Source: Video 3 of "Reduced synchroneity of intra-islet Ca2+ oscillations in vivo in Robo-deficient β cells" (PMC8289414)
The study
The authors use intravital microscopy of the exposed pancreas in anaesthetised mice to ask how the arrangement of endocrine cell types in the islets of Langerhans relates to β cell calcium activity. They compare control mice with Robo βKO mice, in which Robo1 and Robo2 are deleted selectively in β cells; earlier work showed that this alters islet architecture.

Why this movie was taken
It is one of the Robo βKO recordings, a single panel showing an islet in the living pancreas. Green: GCaMP6s, a calcium sensor driven by an insulin promoter and delivered by AAV8 (brighter when calcium rises; expression is mosaic). Red: nuclear H2B-mCherry marking lineage-traced β cells. Yellow: rhodamine-dextran marking vasculature. Blue: probably collagen (second harmonic), as in the related figure; this movie's caption does not name it. Glucose was injected intraperitoneally and recording began once blood glucose exceeded 200 mg/dL. Z-stacks of 12 slices, 8 µm apart, at ~0.03 Hz; printed clock (min:s) runs 00:00 to 10:30. Scale bar 100 µm.

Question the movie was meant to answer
How does the β cell calcium signal behave over time, and across different parts of the islet, when blood glucose is raised?

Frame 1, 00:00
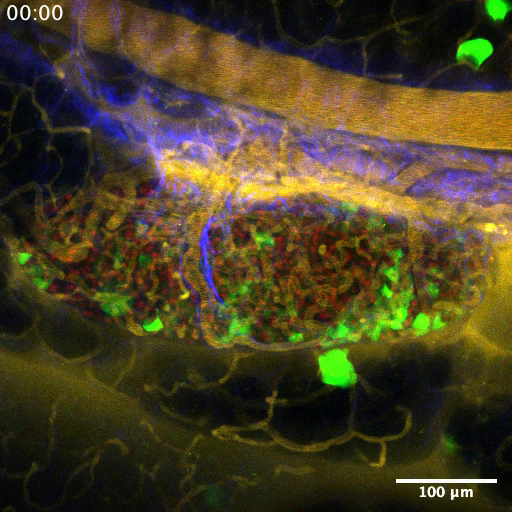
The β cells of this islet sense blood glucose and convert it into insulin release. Glucose enters the cell and is metabolised, rising ATP closes KATP channels, the membrane depolarises, and calcium enters through voltage-gated channels to trigger exocytosis. In normal islets, gap junctions between β cells spread this excitation, so that calcium rises and falls together across the islet. Here the β cells lack Robo1 and Robo2, which is known to disturb islet architecture, and the movie probes whether their calcium activity stays coordinated.

The islet lies against a large dextran-filled vessel and is packed with tortuous capillaries, much denser than those of the surrounding exocrine tissue, so β cells sit close to the blood they monitor. A vessel flanked by probable collagen partly divides it. mCherry-marked β cell nuclei fill both parts, but only some cells show strong GCaMP6s, mostly along the margin away from the large vessel. Several large, very bright cells outside the islet show no obvious mCherry nucleus and may be exocrine cells expressing the sensor off-target.

Blood glucose already exceeds 200 mg/dL, so the β cells are presumably stimulated and no resting baseline is shown. One frame cannot separate high calcium from high sensor expression; only changes within the same cells can.

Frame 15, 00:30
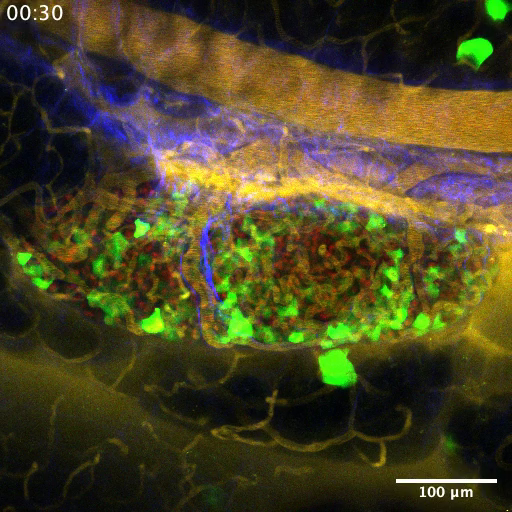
Many β cells have moved from low to high calcium within a single 30-second step, on both sides of the dividing vessel and along the margin facing the large vessel. GCaMP6s brightens in cells that were dim or invisible, while the capillaries and collagen among them barely move, so refocusing is an unlikely cause, and new sensor expression would take far longer. Voltage-gated calcium entry after KATP closure probably underlies the rise.

The response is widespread but uneven. Cells already bright toward the islet's far end change little, perhaps because their calcium was already high or their signal saturated, although dimmer cells at the extreme far end do brighten. Much of the larger lobe's core stays dark, through low calcium or absent sensor. Sampling is too slow to tell a gap-junction wave from separate cells responding to the same blood glucose. The very bright cells outside the islet look constant, but the largest is saturated, so it cannot report a change.

The first frame therefore gives a low-calcium reference for many cells, though not necessarily a true resting baseline.

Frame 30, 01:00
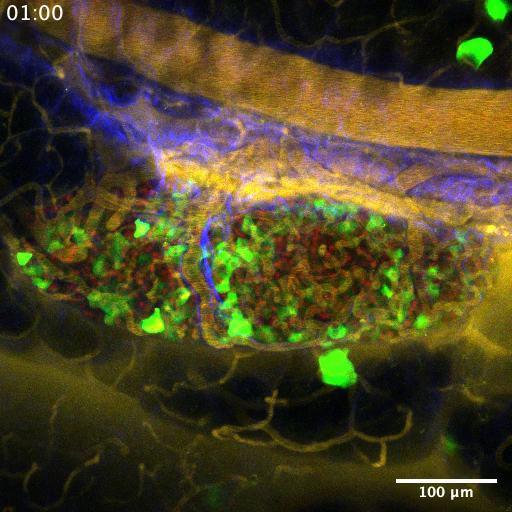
Calcium now moves in opposite directions in different parts of the islet, so its β cells are not rising and falling as one unit. Along the far margin of the larger lobe, toward the islet's end, a chain of neighbouring cells loses much of its GCaMP6s signal, while a cluster beside the dividing vessel brightens. The smaller lobe is also mixed, with some cells brightening as others nearby fade.

The fading cells have probably repolarised, closing voltage-gated channels while pumps clear calcium, as the brightening group depolarises. Because neighbours change together, local gap-junction coupling may persist without islet-wide coordination, although a shared local blood supply could also group them. A wave passing between regions within 30 seconds remains possible.

Capillaries along the far margin look slightly different, so a small focus shift may exaggerate some losses. Fading at the islet's end weakens my earlier suggestion that cells there were saturated. The core remains mostly dark.

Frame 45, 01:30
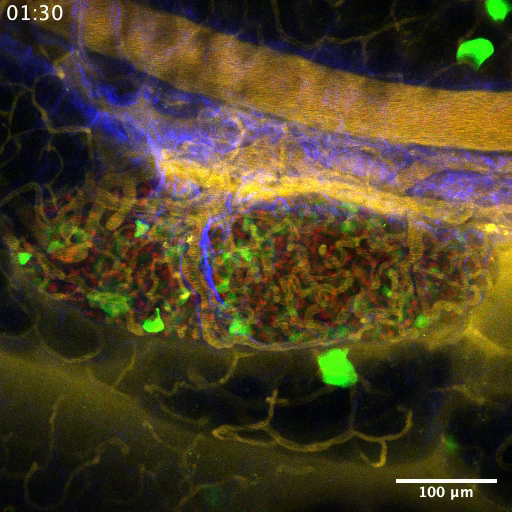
Most of the islet has now dropped into a low-calcium phase together. GCaMP6s fades in both lobes, including the cluster beside the dividing vessel that had just brightened, the margin facing the large vessel and what remained lit at the far end. The mCherry nuclei and dextran-filled capillaries stay clear, so refocusing or a general loss of light is unlikely.

The cells have probably repolarised as potassium channels reopened, stopping calcium entry while pumps export calcium or load it into the ER. Glucose is unlikely to have cleared so quickly, so this is more likely the trough of an oscillation than the end of stimulation.

The far end began falling a step earlier, so the opposite changes at 01:00 may reflect a phase lag rather than independent regions. Residual gap-junction coupling or a shared signal could explain this. A few cells stay bright, perhaps from high sensor expression or sustained calcium, as do the very bright cells outside.

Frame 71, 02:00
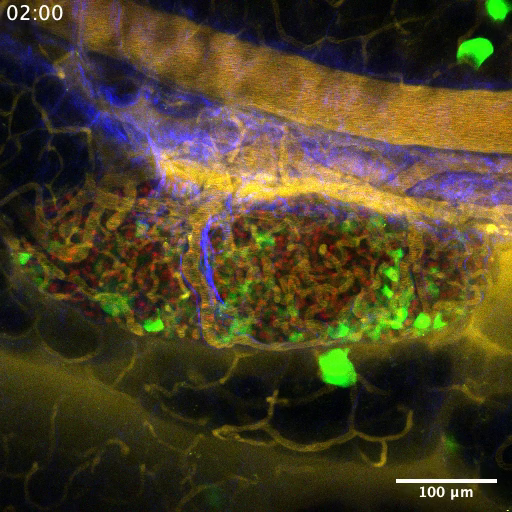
The β cells at the far end of the larger lobe have entered a new high-calcium phase, while the rest of the islet stays low or falls further. A continuous group of neighbours there, running along the outer margin and up towards the core, regains strong GCaMP6s signal within one 30-second step. Cells beside the dividing vessel and in the smaller lobe mostly dim.

This return supports an oscillation: KATP channels have probably closed again, reopening the route for voltage-gated calcium entry while glucose remains high. The far end began falling first and now rises first, which fits a regional phase lead, although an independent local rhythm would look the same. If the other regions follow, a lag is more likely.

The capillaries shift slightly, so focus may exaggerate some single-cell changes, but hardly a rise shared by so many neighbours. The core, still dark despite this adjacent activity, probably has little sensor or does not join in.

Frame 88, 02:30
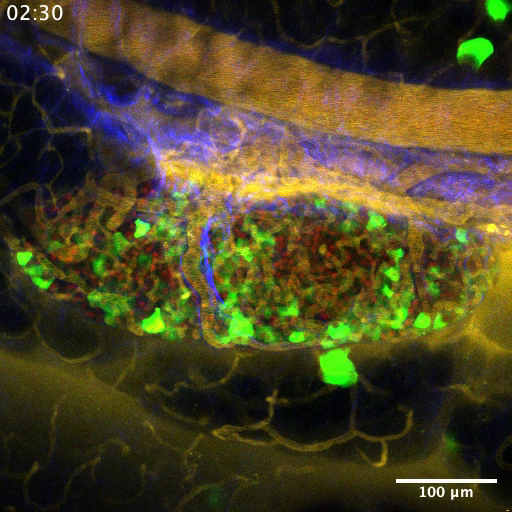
The rest of the islet has now joined the far end in a high-calcium phase. GCaMP6s brightens in the smaller lobe, on both sides of the dividing vessel and along the margin facing the large vessel, while most far-end cells stay bright. This supports the phase lag proposed earlier: one region leads and the others follow within about one 30-second step. The widespread highs at 00:30 and 02:30, with a trough between, suggest a period near two minutes, though one cycle sampled this slowly gives only a rough estimate.

Residual gap-junction coupling could carry depolarisation from the leading region, but separate oscillators with similar periods could line up the same way. The dividing vessel does not keep the lobes out of step here. The vessels shift slightly, but capillaries and mCherry nuclei keep their pattern, so refocusing cannot explain so broad a rise.

Cells between the dividing vessel and the core also light up, so the silent core is smaller than I implied; its centre remains dark.

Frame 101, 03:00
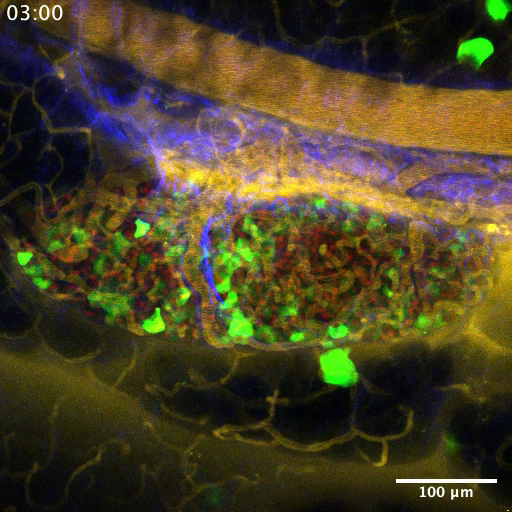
The far end of the larger lobe has repolarised first again, while β cells beside the dividing vessel push to higher calcium. The chain of far-end neighbours, from the outer margin up toward the large vessel, loses most of its GCaMP6s signal within one step. The cluster along the dividing vessel brightens, as do some cells in the smaller lobe. The capillaries around the fading cells stay sharp, so focus loss cannot explain these opposite changes.

This repeats the pattern at 01:00, two minutes later, which strengthens both the rough two-minute period and the far end's phase lead. The leading cells were high at 02:00 and 02:30, so their active phase spans at least two samples before potassium channels probably reopen and calcium entry stops. A lag that holds over two cycles favours weakly coupled regions, perhaps through surviving gap junctions, but independent oscillators with similar periods could still keep this order briefly. The larger lobe's centre remains dark.

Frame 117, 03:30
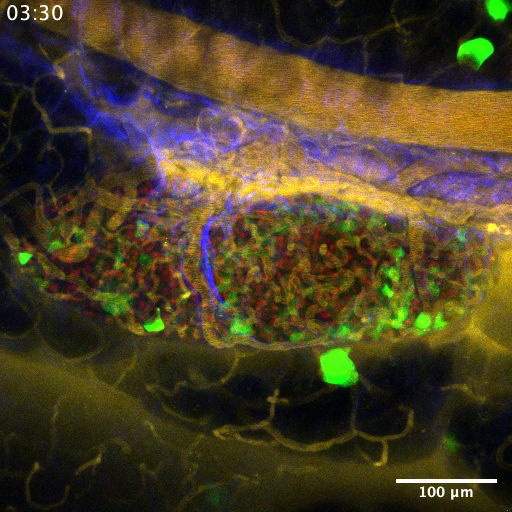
The islet's two main regions swap states: β cells at the far end of the larger lobe return to high calcium as those beside the dividing vessel and across the smaller lobe drop to low. GCaMP6s rises in the far-end chain, from the outer margin up toward the large vessel, while the dividing-vessel cluster that was brightest at 03:00 nearly disappears. Capillaries and mCherry nuclei stay clear around both groups, so these opposite changes are probably real depolarisation and repolarisation.

The far end was low in only one sample this time, against two before, and its rises are now about 90 seconds apart. My two-minute period was therefore too regular; the rhythm probably varies between 90 seconds and two minutes, within the limits of this sampling. The far end still leads, but a shorter trough there while the rest lags suggests weak coupling or separate pacemakers. A few smaller-lobe cells stay bright, and the larger lobe's centre remains dark.

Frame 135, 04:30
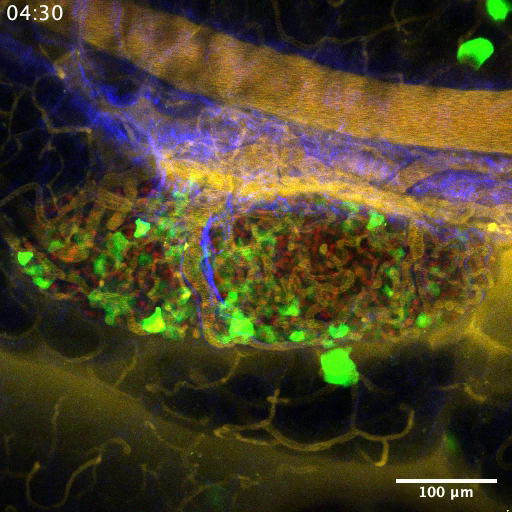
High calcium appears in three overlapping stages: the far end of the larger lobe is already high at 03:30, the base of the dividing vessel and outer margin join at 04:00, and most of the smaller lobe's interior follows at 04:30. The far-end chain stays high through 04:00 and fades only as the smaller lobe lights up, along with cells deeper beside the dividing vessel. Capillaries stay sharp in both regions, so these are probably real depolarisations and repolarisations.

This is not a simple front crossing the islet. Smaller-lobe cells on its outer edge and at its tip, the part farthest from the far end, already brighten at 04:00 with the base, before cells nearer the dividing vessel. The far-end chain and the smaller lobe's interior are also roughly 300 µm apart and light up about a minute apart, or about 5 µm/s, whereas calcium waves in coupled islets travel at 20–200 µm/s (PMC3554663). Staggered local oscillators are therefore at least as likely as excitation handed along by weak gap-junction coupling.

The far end last fell 90 seconds ago, while the smaller lobe's broad highs stay two minutes apart. Its lag has grown from about 30 to 60 seconds, suggesting different regional rhythms.

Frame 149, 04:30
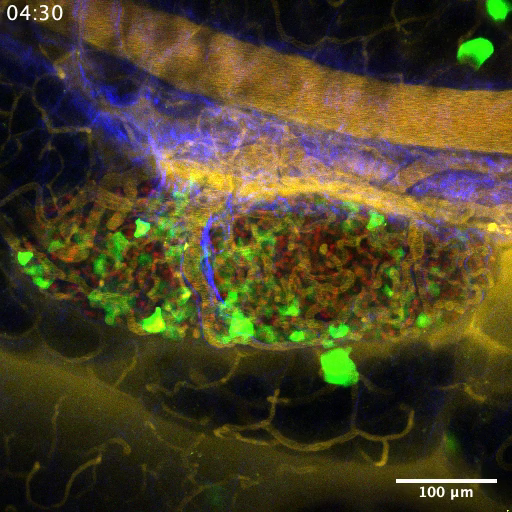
The islet's β cells show no new activity here: the clock still reads 04:30 and this is the same recorded time point, with GCaMP6s unchanged in every region. The calcium pattern therefore stays as described, high across much of the smaller lobe and beside the dividing vessel and low along the far-end chain of the larger lobe. Because no biological time has passed, this is not evidence that the smaller lobe holds a calcium plateau or that the far end has stopped oscillating, and it adds nothing for or against weak coupling versus separate local rhythms.

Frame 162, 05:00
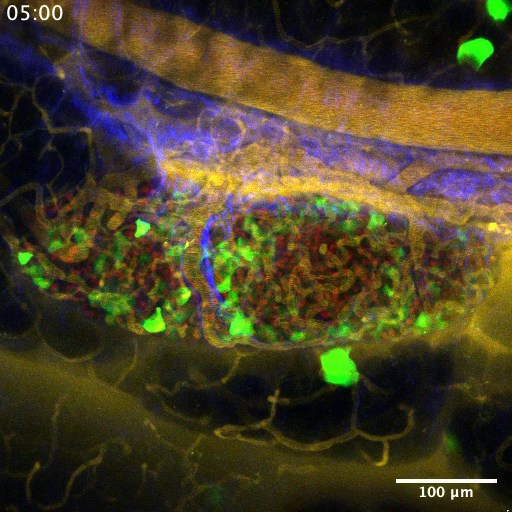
Calcium has moved within the larger lobe: β cells beside the dividing vessel and along part of the margin facing the large vessel switch to high calcium, while those on the outer margin repolarise. GCaMP6s brightens strongly in the dividing-vessel cluster as several bright outer-margin cells nearly vanish and the base begins to dim. Part of the smaller lobe also fades, and the far-end chain starts to brighten, mainly in its outer part. The dividing-vessel cluster, rather than the smaller lobe across from it, is thus the last region to reach its peak in this round.

That cluster has now been bright at 01:00, 03:00 and 05:00, about two minutes apart, whereas the far end rose at 02:00, 03:30 and now, about 90 seconds apart. Different rhythms would explain the shifting lag and favour weakly coupled or separate regional oscillators over one wave, though sampling is coarse. Capillaries shift slightly, so focus may exaggerate some losses, but not these opposite regional changes. The centre stays dark.

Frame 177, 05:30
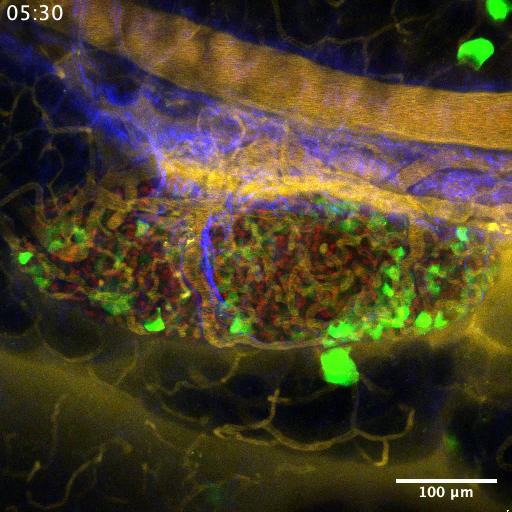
The two regions swap states again: β cells at the far end of the larger lobe depolarise together as those beside the dividing vessel repolarise. GCaMP6s rises strongly in the far-end chain, from the adjoining outer margin up toward the large vessel, and in cells beyond the small vessel crossing that end, so that vessel does not isolate them. The dividing-vessel cluster nearly disappears, and the outer margin nearer the base, parts of the smaller lobe and the margin facing the large vessel dim. Capillaries stay clear around both groups, so calcium probably changed in both.

This repeats the 03:00 to 03:30 exchange two minutes later, but that need not mean the regions are locked. The far end's main rise comes now, after only a partial start at 05:00, yet its high phases so far (about 00:15, 02:15, 03:45 and 05:30) average roughly 105 seconds apart, against 120 for the dividing-vessel cluster. Two rhythms this close could look coordinated for a few cycles, so weak coupling and separate oscillators both remain possible. The larger lobe's centre stays dark beside this activity.

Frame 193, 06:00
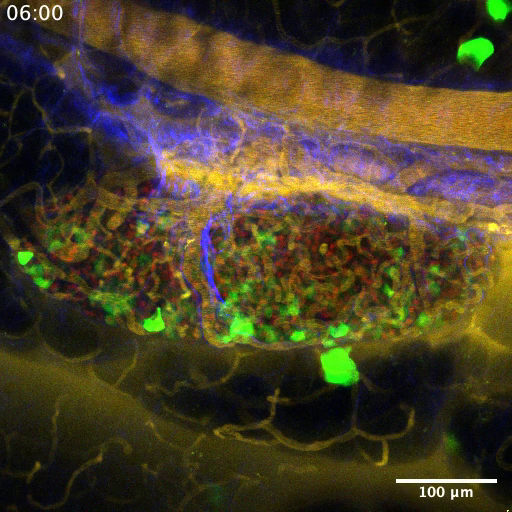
High calcium has moved from the far end of the larger lobe to the base of the dividing vessel and the outer margin beside it. GCaMP6s falls sharply through the far-end chain, including the adjoining outer margin and cells beyond the small crossing vessel, and in cells facing the large vessel. Around the base of the dividing vessel it rises in a broad group extending inward toward the core, and in some smaller-lobe cells just across that vessel and out to the tip. Capillaries barely change, so these are probably real repolarisations and depolarisations.

The base and outer margin also joined after the far end at 04:00, two minutes earlier, but then the far end stayed high with them for a step; now it switches off as they switch on. The order is repeated but the overlap is not, so the offset between these groups is not fixed. That fits weak gap-junction coupling or oscillators with slightly different periods.

The base rises only one minute after the dividing-vessel cluster peaked at 05:00, so that boundary probably includes subgroups with different timing rather than one unit. The larger lobe's centre remains mostly dark.

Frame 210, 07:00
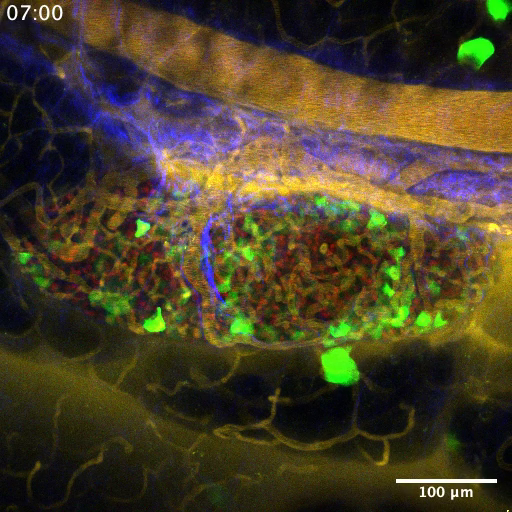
High calcium has gone round the islet and returned to the far end of the larger lobe. At 06:30 the dividing-vessel cluster and smaller-lobe cells across that vessel brighten as the far-end chain reaches its trough. By 07:00 that chain depolarises together, with cells along the margin facing the large vessel, while the base, much of the dividing-vessel cluster and part of the smaller lobe fade. Slight tissue movement may exaggerate the margin's rise, but probably not these opposite regional changes.

Far-end rises now come 90, 120 and 90 seconds apart, about 100 on average. The dividing-vessel cluster's last interval also shortened, to about 90 seconds, but the base and a bright smaller-lobe cell still peak two minutes apart (04:30 and 06:30). A shared quickening across the islet is therefore not established at this sampling, and separate regional rhythms remain as likely as weak coupling or a common drive.

At 05:00 I grouped the facing margin with the dividing-vessel cluster; here it rises with the far end, so these functional groups are not fixed. Active cells now arc around the centre, where mCherry nuclei are plentiful but GCaMP6s stays dark, so missing sensor or non-participation remain possible.

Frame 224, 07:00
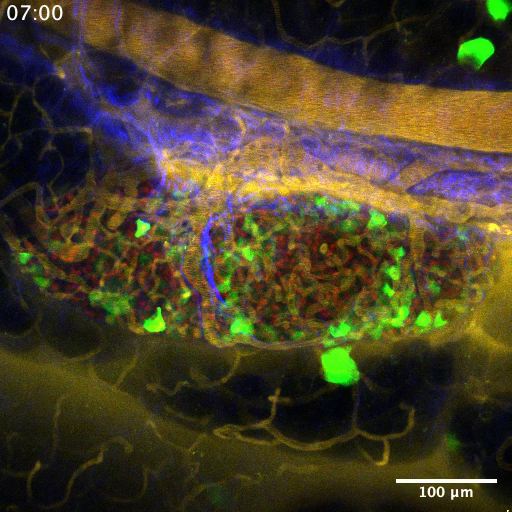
The islet's β cells show no new activity: the clock still reads 07:00, so this is the same recorded time point, and GCaMP6s is unchanged in every region. Calcium therefore remains as described, high along the far-end chain of the larger lobe and in cells facing the large vessel, and low through much of the base and parts of the smaller lobe, with the centre still dark. Because no biological time has passed, the far end's persistent brightness is not a calcium plateau, and its active phase at this point is still documented by a single sample. The repeat neither supports nor weakens weak coupling, common drive or separate regional rhythms; the next true time point will show whether high calcium again passes from the far end to the outer margin and base.

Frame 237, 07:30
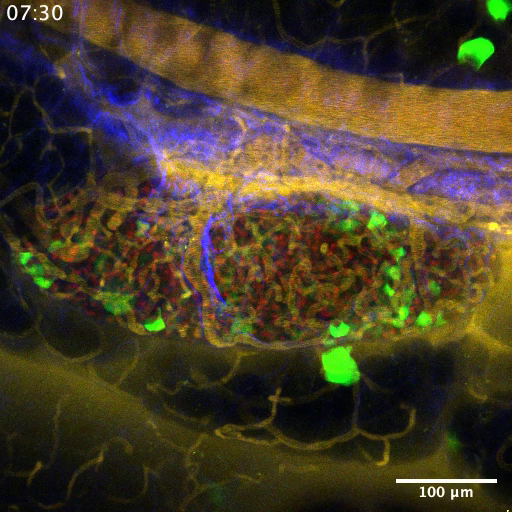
The β cells in the middle of the islet have repolarised together, leaving high calcium mainly toward its two ends. GCaMP6s nearly vanishes in the dividing-vessel cluster, fades strongly at the base and is lost from part of the margin facing the large vessel. A bright smaller-lobe cell near the dividing vessel also fades. Most of the far-end chain and the adjoining outer margin stay bright, though some cells dim, while several cells at the smaller lobe's opposite tip brighten. Capillaries and mCherry nuclei stay clear in the darkened middle, so focus loss is unlikely.

The far end therefore has a second high sample, and its activity has not passed to the base as it had by 06:00; the interval between them varies. The tip's rise beside a middle that is switching off is unlikely to be a front arriving from the far end. Nor is it simply the tail of the activity near the dividing vessel at 06:30, because these tip cells were already high at 06:00 and had dimmed by 07:00 before rising again. The tip probably runs a step or more ahead of the dividing-vessel region, as a local rhythm or an early-starting part of the smaller lobe. Coupling, if present, is probably weak.

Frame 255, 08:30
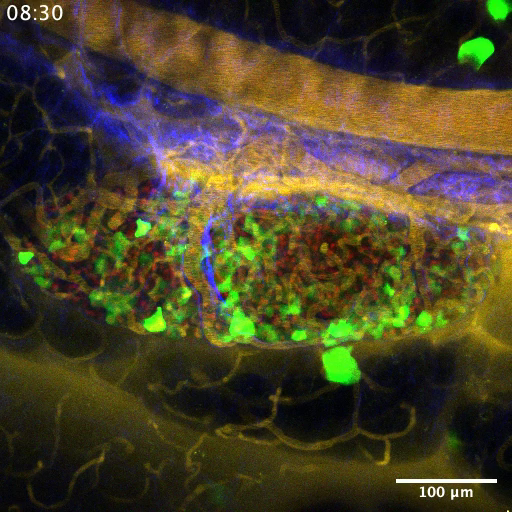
High calcium has passed from the far-end chain to the base of the dividing vessel, then widened until most of the islet is active together. At 08:00 the far-end chain repolarises, with cells facing the large vessel, while the base, nearby outer margin and much of the smaller lobe depolarise. Cells beyond the small crossing vessel stay high or brighten as the chain beside them goes dark, so the two sides of that vessel can separate. By 08:30 GCaMP6s rises along the dividing vessel and the outer margin, and the far-end chain returns after just one low sample.

This is the broadest overlap since 02:30. The dividing-vessel cluster is again about two minutes from its last high (06:30), while the far end rises 90 seconds after its last. At 02:00 and 03:30 the far end rose before the base; now its chain rises after it. Slightly different rhythms would drift past each other like this, favouring weakly coupled or separate oscillators over one fixed pacemaker, though the chain could also have been recruited last along the outer margin. Capillaries barely move, so refocusing cannot explain it. The centre stays mostly dark even now, which favours missing sensor or non-participation.

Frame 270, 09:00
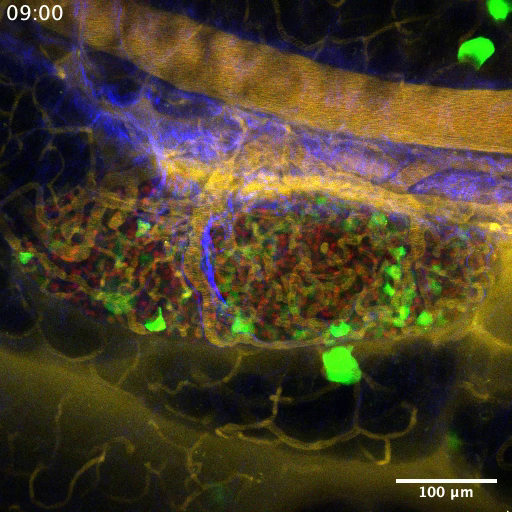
The β cells around the dividing vessel, at the base and across most of the smaller lobe have repolarised together, while the far end of the larger lobe remains in high calcium. GCaMP6s nearly vanishes along the dividing vessel and much of the outer margin. In the far end it strengthens in cells toward the large vessel and in some just beyond the small crossing vessel, even as cells along its outer edge and extreme end fade. The tissue shifts slightly, so some smaller-lobe losses may be exaggerated, but capillaries stay sharp.

The broad activity at 08:30 was therefore a brief overlap between one region's active phase ending and another's building. The inner far-end cells now peak a step after the base and outer margin switch off, whereas in the first minutes they were active first. That reversal of order is what a faster far-end rhythm drifting past the rest would produce; recruitment of the far end after the base and outer margin by weak coupling would look similar in this one cycle. The larger lobe's centre stays dark.

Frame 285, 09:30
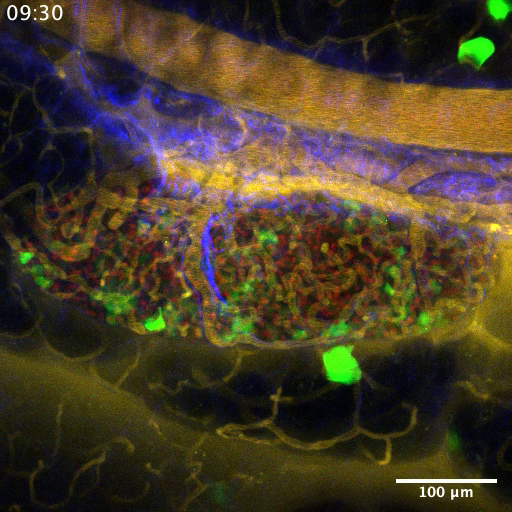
The islet falls to its quietest point so far: the far end of the larger lobe repolarises before most other β cells have begun a new active phase. The far-end chain loses much of its GCaMP6s signal, as do the bright outer-margin cell and cells facing the large vessel, and the base's brightest cell dims too. Few cells anywhere are near their highest signal.

Small rises appear in a loose group running inward from the base, in a separate patch near the dividing vessel, and in smaller-lobe cells along the outer edge to its tip. The patch was also bright at 04:00, 06:00 and 08:00, each time before the main dividing-vessel cluster, and the tip led at 07:30, so these cells probably mark the leading edge of that region's next cycle.

This is not a clean handover from the far end to the base like that between 05:30 and 06:00, because the base is still falling. Two regional rhythms whose troughs happen to coincide would give such a lull while glucose stays high, just as their peaks coincided at 08:30. Capillaries shift slightly, so focus may exaggerate single-cell losses, but hardly a fall this widespread. The centre remains dark.

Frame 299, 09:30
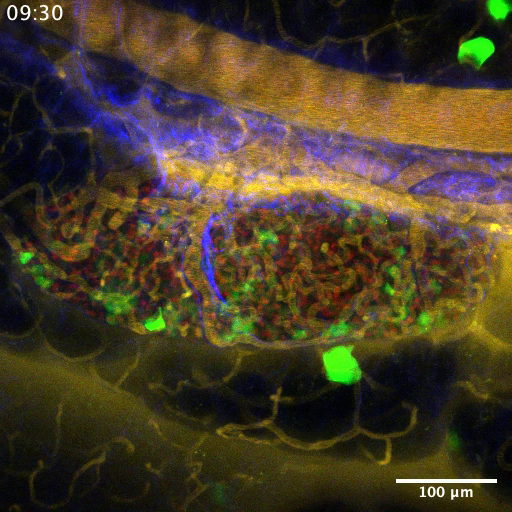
The islet's β cells show no new activity: the clock still reads 09:30, so this is the same recorded time point, and GCaMP6s is unchanged in every region. Calcium therefore stays as described, low through most of the islet, with small rises in the loose group inward from the base, in the patch near the dividing vessel and along the smaller lobe's outer edge to its tip, a weak remnant in the far-end chain and the centre still dark.

Because no biological time has passed, the quiet state is not evidence that stimulation has ended or that the rhythm has stopped; it still rests on a single sample. The repeat adds nothing for or against weak coupling versus separate local rhythms. The next true time point can show whether the cells that have begun to brighten are followed by the rest of their region.

